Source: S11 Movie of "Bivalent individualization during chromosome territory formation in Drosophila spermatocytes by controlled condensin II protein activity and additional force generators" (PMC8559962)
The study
The authors use time-lapse imaging of Drosophila melanogaster spermatocytes to study how chromosomes are arranged in the nucleus before meiosis and how they then segregate. They vary condensin II proteins, including Cap-H2, by mutation or overexpression.

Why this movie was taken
It is the overexpression case. Extra Cap-H2 (isoform F, EGFP-tagged, UASt transgene) is driven in early spermatocytes by bamP-GAL4-VP16. Cells also express Cenp-A/Cid-EGFP, marking centromeres (green dots), and the histone His2Av-mRFP, marking chromatin, with a weaker diffuse signal throughout the nucleus (magenta). One panel follows a spermatocyte from a dissected, opened testis through the first meiotic division (M I). Each frame is a maximum intensity projection of a spinning disc confocal stack (46 planes, 0.5 µm apart), taken every 45 s at 25°C. Magenta display settings were adjusted over time, so its brightness is not comparable between frames. The clock (h:min:sec) starts at the first frame and runs to 1:01:30. Scale bar 3 µm.

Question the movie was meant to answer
How do chromosomes and their centromeres behave during M I when Cap-H2 levels are raised?

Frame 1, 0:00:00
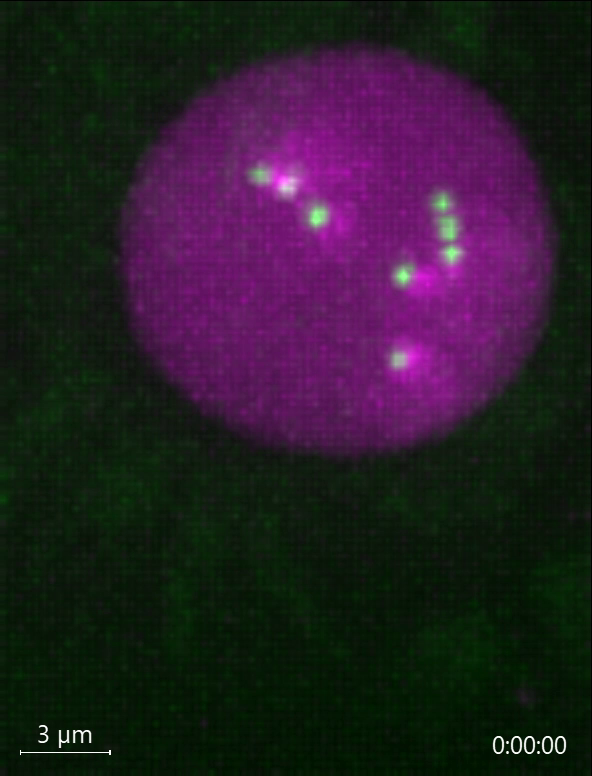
This is a primary spermatocyte nucleus shortly before meiosis I, with four chromosome pairs (X-Y, 2, 3 and the tiny 4). Drosophila males make no crossovers, so in wild type dedicated conjunction proteins hold homologs together as bivalents. Chromosomes normally separate into territories, apparently with help from condensin II, then condense after nuclear envelope breakdown. Spindle microtubules capture the kinetochores built on Cenp-A chromatin, and tension across each linked pair lets the homologs bi-orient before anaphase I pulls them apart. Sister centromeres stay together and act as one unit. The experiment asks whether excess Cap-H2, a condensin II subunit, spoils this, perhaps by over-resolving chromosomes and breaking the homolog links needed for bi-orientation.

The cell is still in prophase I: free His2Av fills a round nucleus about 14 µm across with a sharp edge, so the envelope still appears to be a barrier. I count about eight Cenp-A spots, the number expected if each of the eight chromosomes shows one centromere, with sisters unresolved and homologous centromeres apart. Two groups of three and two single spots lie beside small His2Av-rich patches, probably pericentromeric heterochromatin, while most chromatin remains diffuse. Separate centromeres alone do not show that homologs have lost their links, because arms could still join them, and projection flattens depth.

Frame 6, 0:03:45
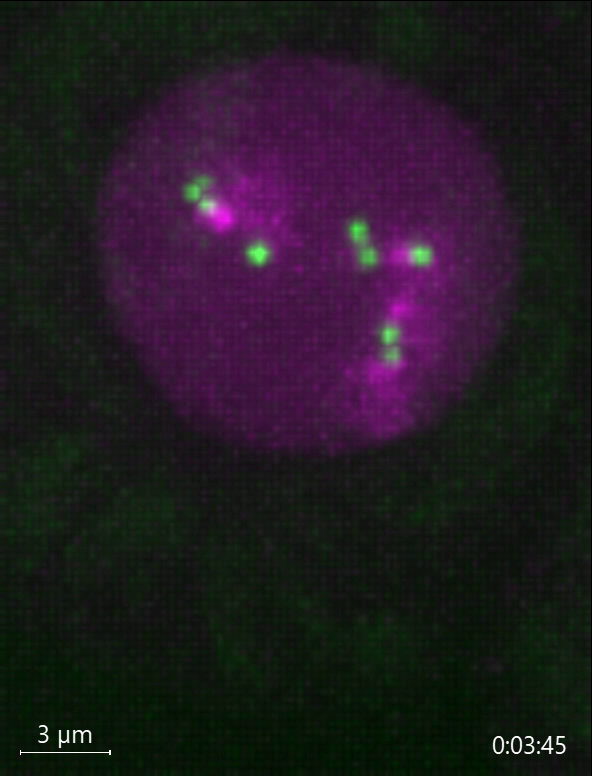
The nuclear envelope is beginning to leak, so this cell is leaving prophase I, and its centromeres have become mobile, shifting by up to about 2 µm in 45 s. The pair and the single centromere nearest one side of the nucleus moved inward, and the two lower centromeres, once nearly 3 µm apart, now lie less than 1 µm apart. Part of this could be the nucleus rolling, because projection turns depth changes into apparent approach, so closeness does not yet show homolog linkage. Spindle capture is unlikely while the nucleus stays round. Cytoplasmic microtubules pushing or pulling through the envelope are a possible source of movement.

His2Av-rich chromatin now stands out more against the nucleoplasm, and the nuclear edge looks softer. From about 0:03:00 the free nuclear His2Av signal falls while the cytoplasmic signal roughly doubles from its starting level. A change of display gain would move both the same way, so leakage is the better explanation, with early condensation possibly adding to the contrast. I see eight, perhaps nine, Cenp-A spots: the extra one could be a centromere previously hidden by overlap, or briefly resolved sisters.

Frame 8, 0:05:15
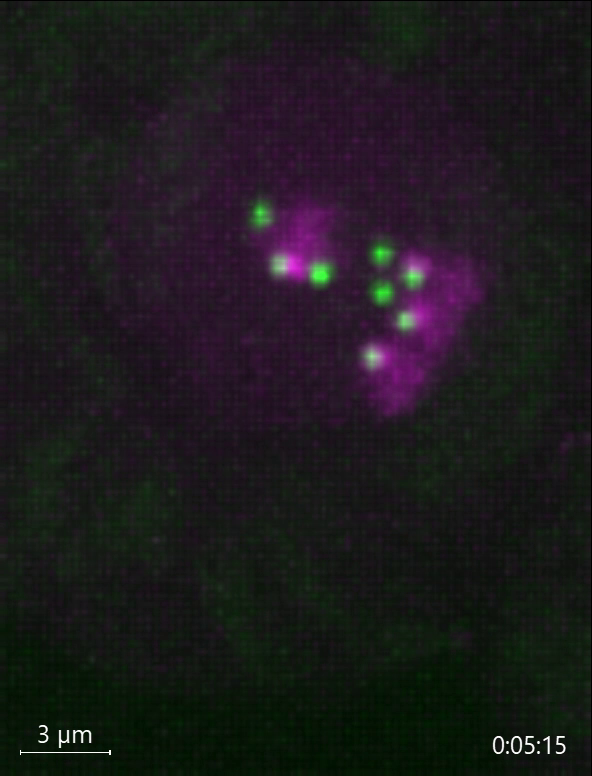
The nuclear envelope is losing its barrier function, so this cell is passing through nuclear envelope breakdown into prometaphase I. Over 90 s, free nuclear His2Av falls by nearly half and the cytoplasmic signal rises further, while chromatin stays distinct, as expected of continued leakage. A faint round outline persists, consistent with fly spermatocytes becoming permeable while membranes remain around the nuclear region [PMC5957430].

His2Av-rich chromatin gathers into a small mass and a broader one near the nuclear periphery, as condensation begins; excess Cap-H2 may contribute, but this movie has no control. The small mass holds a little over a third of the His2Av and three Cenp-A spots, and the larger one holds the rest, with five spots along its inner face. In a control spermatocyte from the same study, three compact territories carry two, two and four. The odd 3:5 split here could mean that some homologs already lie apart, as reported for autosomes after Cap-H2 overexpression [PMC9359577], although hidden overlap remains possible. The lower two centromeres move apart to about 1.6 µm, while the central pair closes, then reopens, but no sustained bi-oriented stretch is evident.

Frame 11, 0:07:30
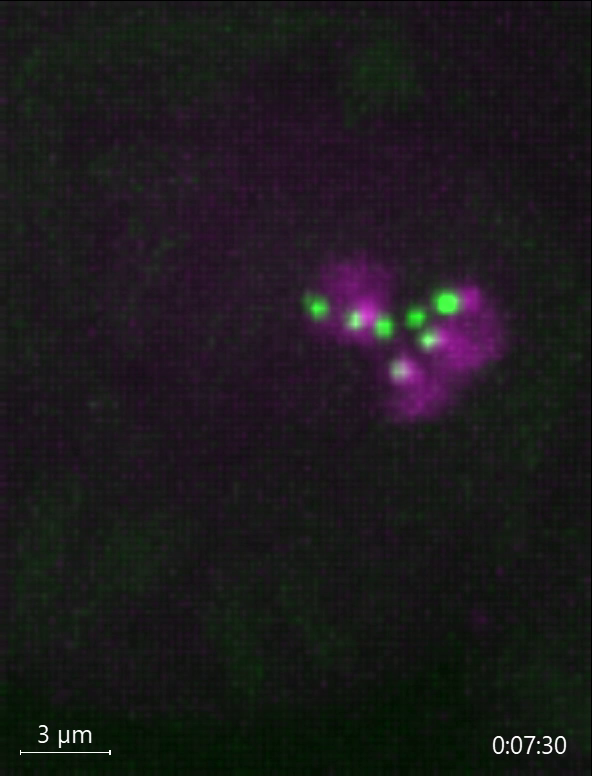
The chromosomes are congregating in prometaphase I, with the smaller mass moving about 3 µm toward the larger one, which barely shifts. The small mass moves fastest in the first 45 s, when its outermost centromere travels about 2 µm. Its Cenp-A spots lie mostly on or ahead of its leading side, which could suggest kinetochores being drawn along newly captured microtubules. Such capture would be early, however: in other fly spermatocytes microtubules stay out of the nuclear region for three to five minutes after envelope breakdown, and much congression happens even without working kinetochores [PMC5957430]. Forces from the assembling spindle are therefore an equally good explanation. The unequal movement of the two masses argues against simple rolling of the whole nucleus.

Seven Cenp-A spots are now visible. Two near the far end of the larger mass have merged into one brighter spot that persists for at least 45 s, so overlap or close association explains the lower count better than loss. The centromeres form an arc along the facing sides of the two masses, and no pair is clearly stretched toward opposite poles, so bi-orientation is not yet evident. Free His2Av fades further, consistent with continued leakage from the nuclear region. Gathering is expected in normal prometaphase too, so it does not by itself reveal a Cap-H2 effect.

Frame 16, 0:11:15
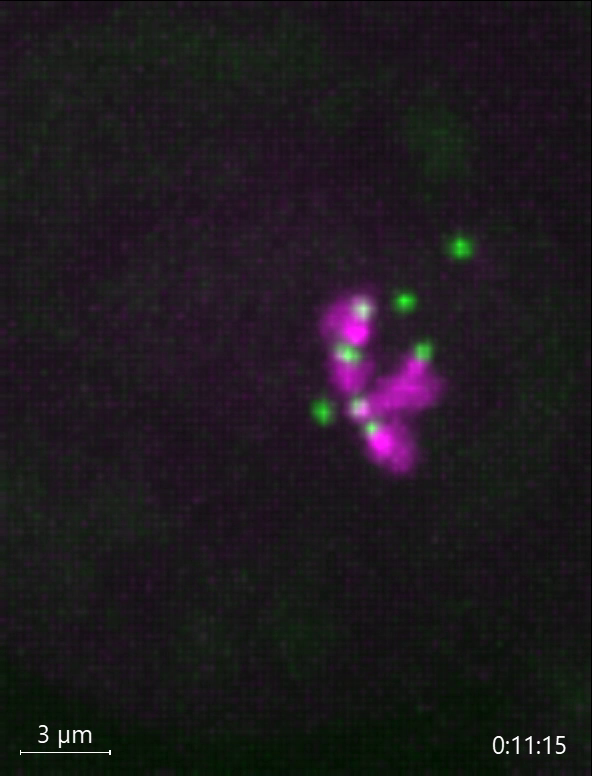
The large chromosomes are condensing into separate bodies in prometaphase I, each apparently with a single centromere, while pulling forces move individual centromeres away from the group. At 0:09:00 four compact His2Av-rich foci, probably pericentromeric heterochromatin, each carry one Cenp-A spot. One of them, with its chromatin, moves almost 2 µm away from the rest of the small mass and then comes back, while the larger mass resolves into two lobes. This is what autosomes without a partner link would look like, and such univalents have been reported after Cap-H2 overexpression [PMC9359577]; some may still be joined by chromatin. The fainter remainder of the small mass carries two centromeres and could be the X-Y pair. All eight Cenp-A spots are visible again, so the merged spot was two overlapping centromeres, as suspected.

In the last 45 s, two centromeres moved about 2 µm in roughly opposite directions, one leaving a close neighbour 2.6 µm behind. This sudden, directed motion suggests kinetochore microtubules pulling toward opposite sides. The first of these and its neighbour carry almost no His2Av and could be the two tiny fourth chromosomes coming apart; the other may be a centromere stretched ahead of its arms. Ordinary prometaphase reorientation could look similar, so persistence will matter.

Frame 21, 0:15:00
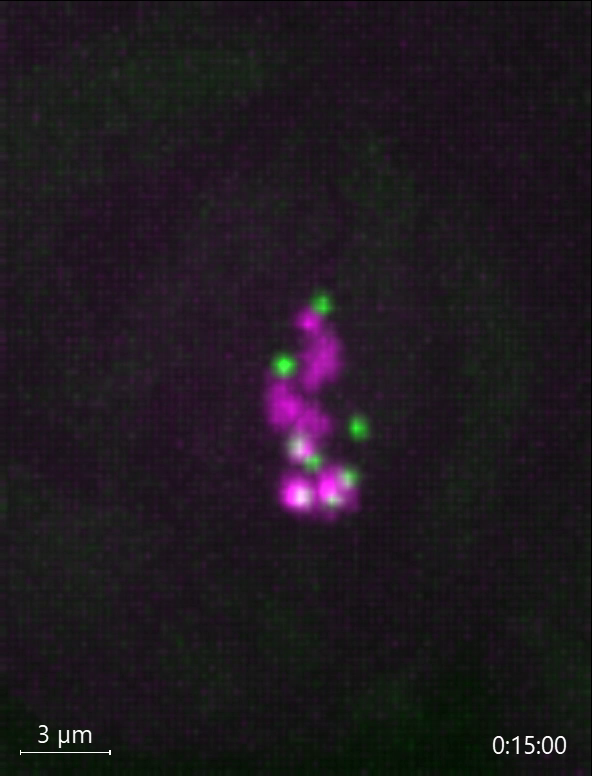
The chromosomes are still in prometaphase I, first gathering and then being stretched out by what are probably kinetochore microtubules. By 0:12:45 the large chromosomes have packed into a cluster about 4 µm long, so the opposed arrangement at 0:11:15 did not last. One centromere with no visible His2Av, probably a fourth chromosome, is then more than 4 µm from any other before it comes back. Its isolation hints at a missing partner link, though a thin thread could escape detection.

In the next 45 s, two upper centromeres draw out chromatin behind them, and by 0:15:00 the group forms a column about 7 µm long. One belongs to a smaller pair whose two centromeres stay roughly 3 µm apart with chromatin between them from 0:13:30, the first hint of a bi-oriented pair. Beside it, chromatin of larger chromosomes reaches from the other upper centromere toward a lower one. This could be linked homologs pulled apart, or univalents trailing their arms and overlapping in projection. The two compact, His2Av-bright blocks at the far end together hold about a third of all the His2Av, probably too much for X-Y, so they are more likely two large autosomes.

Eight Cenp-A spots remain, so sister centromeres still act together.

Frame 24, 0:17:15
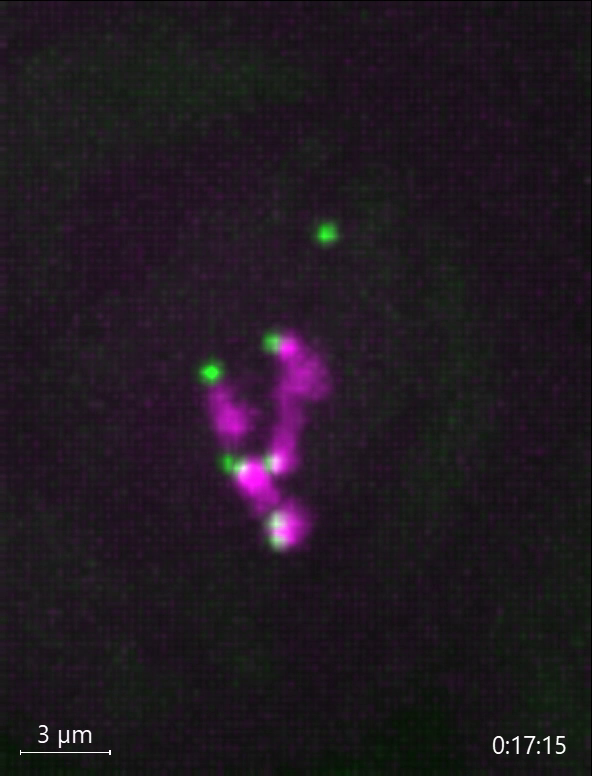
Two pairs of centromeres now look bi-oriented under tension, while one centromere has been pulled away alone. In the right-hand column, continuous chromatin joins an upper and a lower Cenp-A spot that stay about 3.6-4 µm apart from 0:15:45 onward. A second, roughly parallel pair holds at about 3 µm, as it has since 0:13:30, though its chromatin thins toward the lower centromere. This second pair has clearly less chromatin and His2Av-poor centromeres, resembling X-Y in a control spermatocyte of the same study, and its steady spacing favours a true bivalent. The column holds about twice as much His2Av, enough for two large autosomes. Since autosomal pairing is reported to fail when Cap-H2 is overexpressed [PMC9359577], these may be entangled or overlapping univalents rather than properly linked homologs.

The two His2Av-bright blocks, probably the other two large autosomes, move from about 1.2 to 2 µm apart with some chromatin still between them, so they too may be loosely attached or merely touching.

The centromere without visible chromatin apparently moved up beside the right-hand column by 0:15:45, then left in the last 45 s, ending about 4 µm from any other. It is probably a fourth chromosome lacking a working partner link. That fits excess Cap-H2 damaging pairing or conjunction, but without a control the cause is unproven. Eight spots remain.

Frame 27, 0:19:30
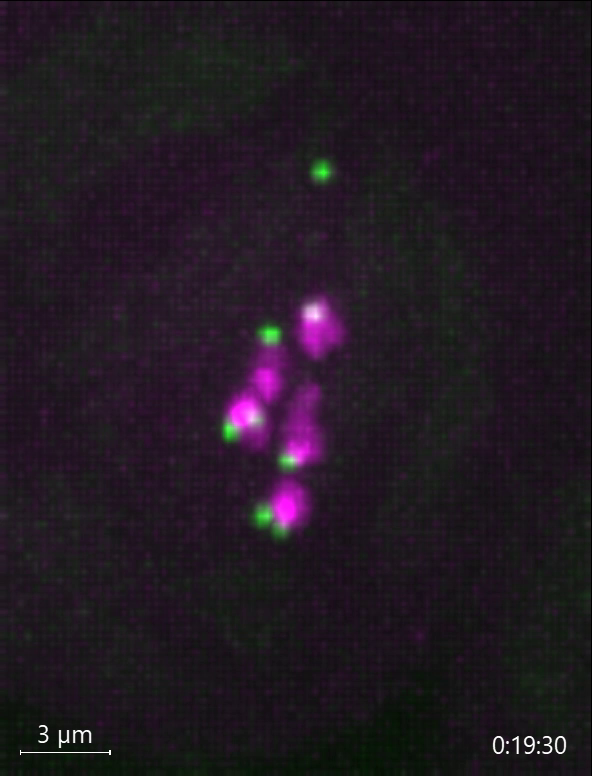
Two large chromosomes in the right-hand column lose the chromatin connection between them while microtubules pull on their centromeres. These move from 4 to about 5.6 µm apart by 0:18:45 as the joining chromatin thins to a faint thread. By 0:19:30 a gap of nearly 1 µm separates the two bodies, and the lower one keeps a tapered tail pointing toward the other. Thinning before the gap favours a stretched connection giving way over two merely overlapping univalents, though a thread below detection could remain. Whether it was a weak homolog link or leftover entanglement of chromosomes that never paired properly cannot be told here.

The two His2Av-bright blocks, probably the other two large autosomes, also part, going from 2 to about 3.3 µm with no chromatin visible between them. The smaller left pair, possibly X-Y, still seems joined, so this piecemeal separation looks like large chromosomes without lasting links in prometaphase rather than coordinated anaphase I. That is the expected picture if excess Cap-H2 prevents or weakens autosomal pairing.

The lone centromere, probably a fourth chromosome, travels another 2 µm away, presumably poleward. Eight spots remain, so sister centromeres still act together.

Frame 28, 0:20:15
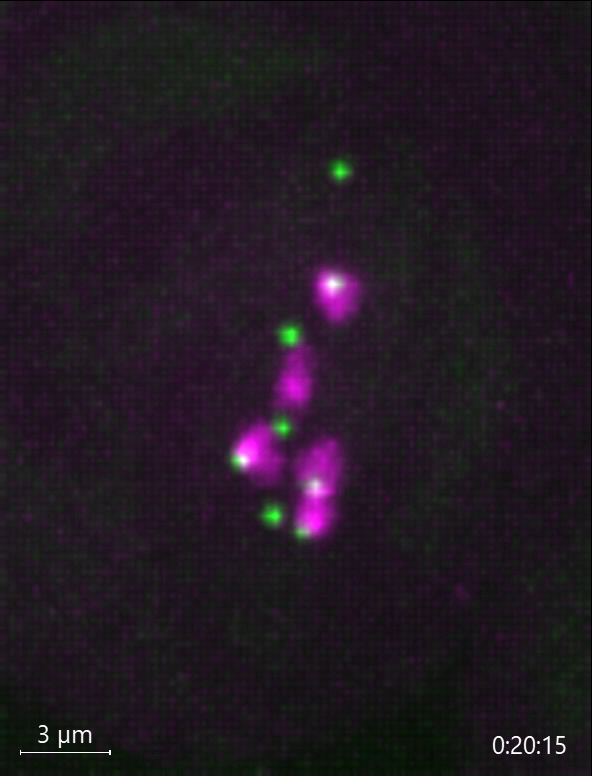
The two large chromosomes of the right-hand column, possibly homologs, have now clearly come apart, and kinetochore microtubules are probably drawing them toward opposite poles. Their centromeres separate from about 5 to 6.7 µm in 45 s, and the chromatin gap widens from under 1 µm to nearly 4 µm. The lower chromosome also loses its tapered tail and rounds up, as expected of arms recoiling once a stretched connection gives way. This strengthens the case for true separation.

Coordinated anaphase is still not evident. The pair to the left holds at about 3 µm with chromatin between its centromeres, fading toward the lower one. As a whole it carries only about 40% as much His2Av as two large chromosomes, the same ratio as X-Y to an autosomal bivalent in a control spermatocyte of this study, so it is probably X-Y. The left His2Av-bright block carries as much His2Av as the released upper chromosome, so it is probably a large autosome. It moves about 1 µm downward, clear of X-Y chromatin, and slightly closer to the other bright block. The centromeres of both blocks lie on their lower sides, so both may be attached toward the same pole, an error open to univalents.

Eight Cenp-A spots remain, so sister centromeres are not visibly separating.

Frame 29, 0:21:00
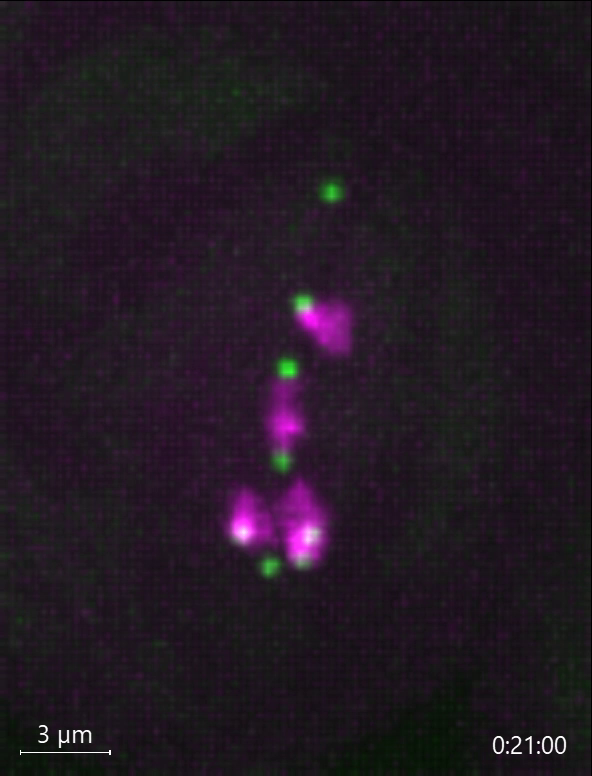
Both His2Av-bright blocks, probably two large autosomes, now appear to be pulled toward the same pole, as suspected. All eight centromeres shift downward, mostly by 1 µm or more, probably spindle or sample drift, but the left bright block moves furthest. It gains more than 1 µm on the intact pair, probably X-Y, and draws level with the lower of the two separated large chromosomes, its centromere leading and arms trailing upward. The other bright block largely overlaps that chromosome, leaving their centromeres about 1 µm apart. Three large chromosomes thus lie on one side and one on the other.

The centromeres of the two chromosomes that came apart continue to separate, from 6.7 to about 7.7 µm. The upper one swings about its centromere, its arms fanning out behind, as expected of a univalent held from one side.

The remaining bivalent still holds at about 3 µm, with chromatin now traceable close to both centromeres. This persistence supports a surviving homolog link and argues against anaphase I having begun. Two chromatin-poor centromeres, probably fourth chromosomes, lie at opposite ends of the array.

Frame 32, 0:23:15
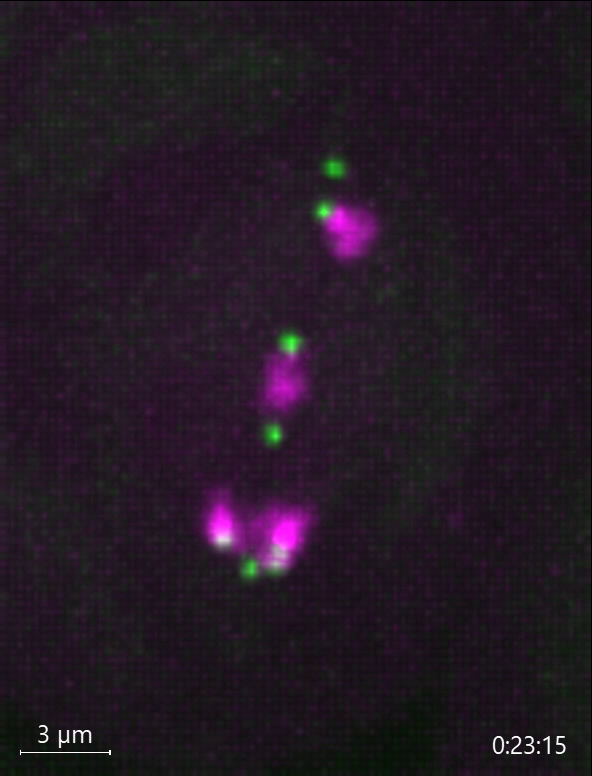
The separated upper homolog is now being pulled to one pole while one bivalent remains at the spindle middle. Over the first 90 s its centromere gains only slowly and swings around its chromatin. In the last 45 s it travels about 2.3 µm, reaching within 1.5 µm of the upper chromatin-poor centromere and coming to lie nearly 12 µm from the lower group. This burst suggests its kinetochore fibre shortening with no partner resisting. It also supports the chromatin-poor centromere, probably a fourth chromosome, already being near that pole.

The bivalent's centromeres stay about 3 µm apart even as the pair shifts nearly 1 µm away from the lower group, so its link probably holds. Its chromatin now sits closer to the upper centromere, leaving a small gap at the lower one, perhaps bridged by a thread too thin to see.

Below, both His2Av-bright blocks still cluster with the lower large homolog and the other probable fourth chromosome. If the bivalent divides evenly, this predicts unequal 3:5 segregation. Anaphase I has not visibly begun.

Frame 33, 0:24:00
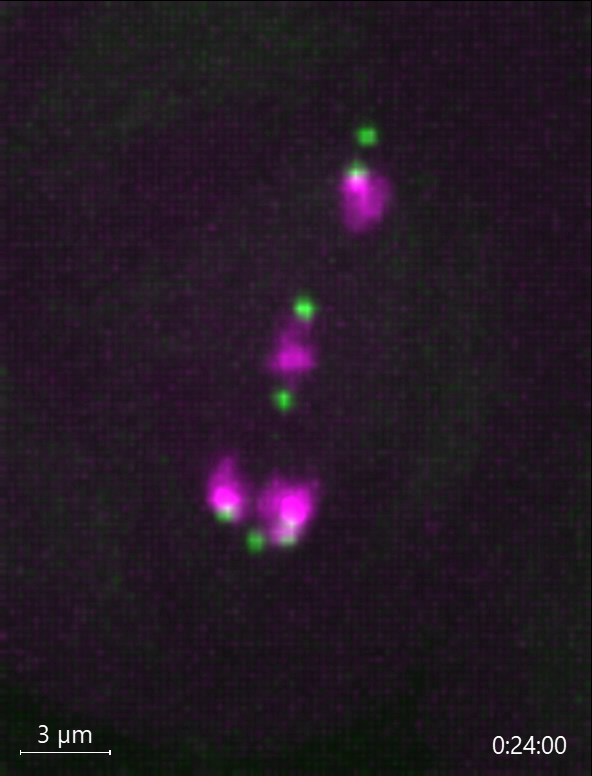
The segregation array is nearly static: one bivalent remains under balanced tension while the separated chromosomes stay near opposite poles. Every centromere shifts the same general way, by about 0.9 µm in the lower group and up to 1.7 µm at the top, so most of this is probably the spindle drifting and tilting, with perhaps slight spreading of the polar groups.

The bivalent's centromeres hold at about 3 µm and sit almost midway between the two groups, with gaps of nearly 5 µm on each side. Its chromatin gathers between them and tapers toward both kinetochores, with a faint strand now reaching the lower one. This supports the thin bridge suggested earlier and a homolog link still resisting opposed kinetochore fibres.

Both His2Av-bright blocks keep their centromeres on the poleward side, consistent with continued attachment to the same pole. Two centromeres in the right block now overlap too closely to count separately. Anaphase I has still not visibly begun.

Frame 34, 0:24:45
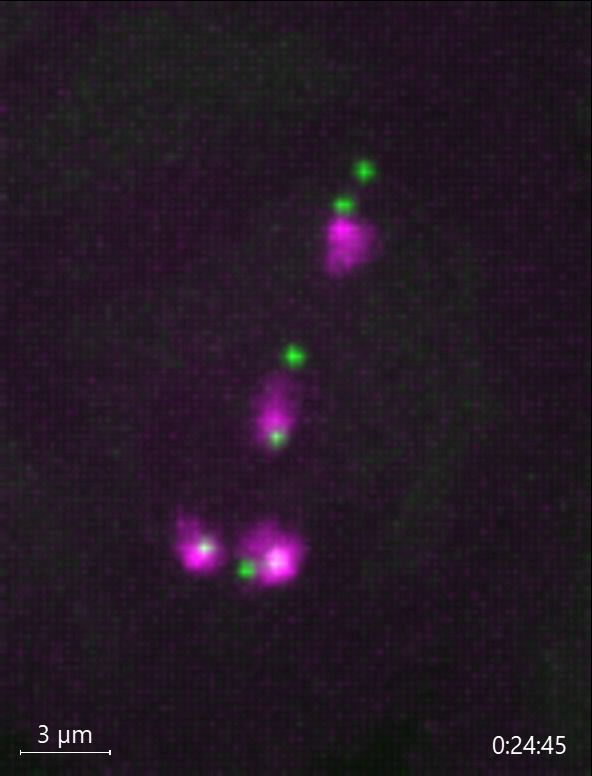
The remaining bivalent still appears linked, but it rocks slightly toward the lower pole while its chromatin slides between its two kinetochores. The whole array drifts about 1 µm downward, so only relative movement is informative. The bivalent gains roughly 0.4 µm on the lower group. Its centromeres stay 2.8-3 µm apart, yet its chromatin now reaches the lower centromere and leaves a small gap at the upper one, reversing the earlier arrangement. Such a reversal suggests a flexible, loaded connection rather than two homologs moving independently, although tilting in projection could contribute.

The polar groups come no farther apart, so the slight spreading I suggested last time is not supported, and anaphase I has not visibly begun.

In the lower group, the left bright block's centromere no longer leads but lies on its equatorial, inner side. The chromosome has probably swung around its attachment or lost tension, which weakens centromere position as evidence of steady poleward pull. Its location still fits unequal segregation.

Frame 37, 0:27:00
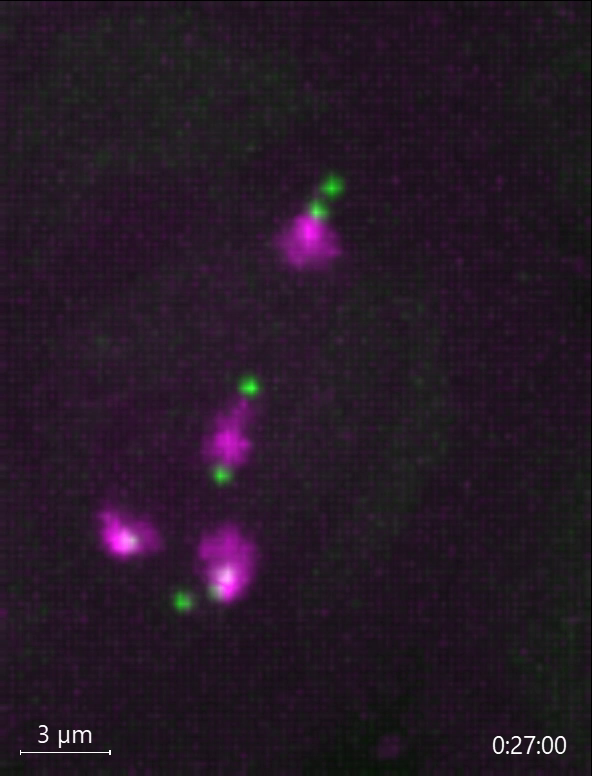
The last linked bivalent remains under opposed pull, while the chromosomes around it settle further into an unequal 3:5 arrangement. Its centromeres first hold at 2.7-2.8 µm, then reach about 3.1 µm. Both now lie outside the chromatin, which tapers to a thin strand toward the upper one, as expected of a surviving homolog link being stretched.

The bivalent steadily falls about 1 µm further from the separated upper homolog without splitting, so it is probably sliding off-centre along a slightly lengthening array. The lower probable fourth chromosome also jumps about 1 µm poleward in the first 45 s. Anaphase I has not visibly begun.

The left bright block's centromere returns to its poleward side with arms trailing in a V, so its inward position was brief, and attachment to the lower pole again looks likely. The block nevertheless moves sideways, to about 3.5 µm from its presumed partner. Two centromeres in the right block resolve again, restoring eight spots; sisters still act together.

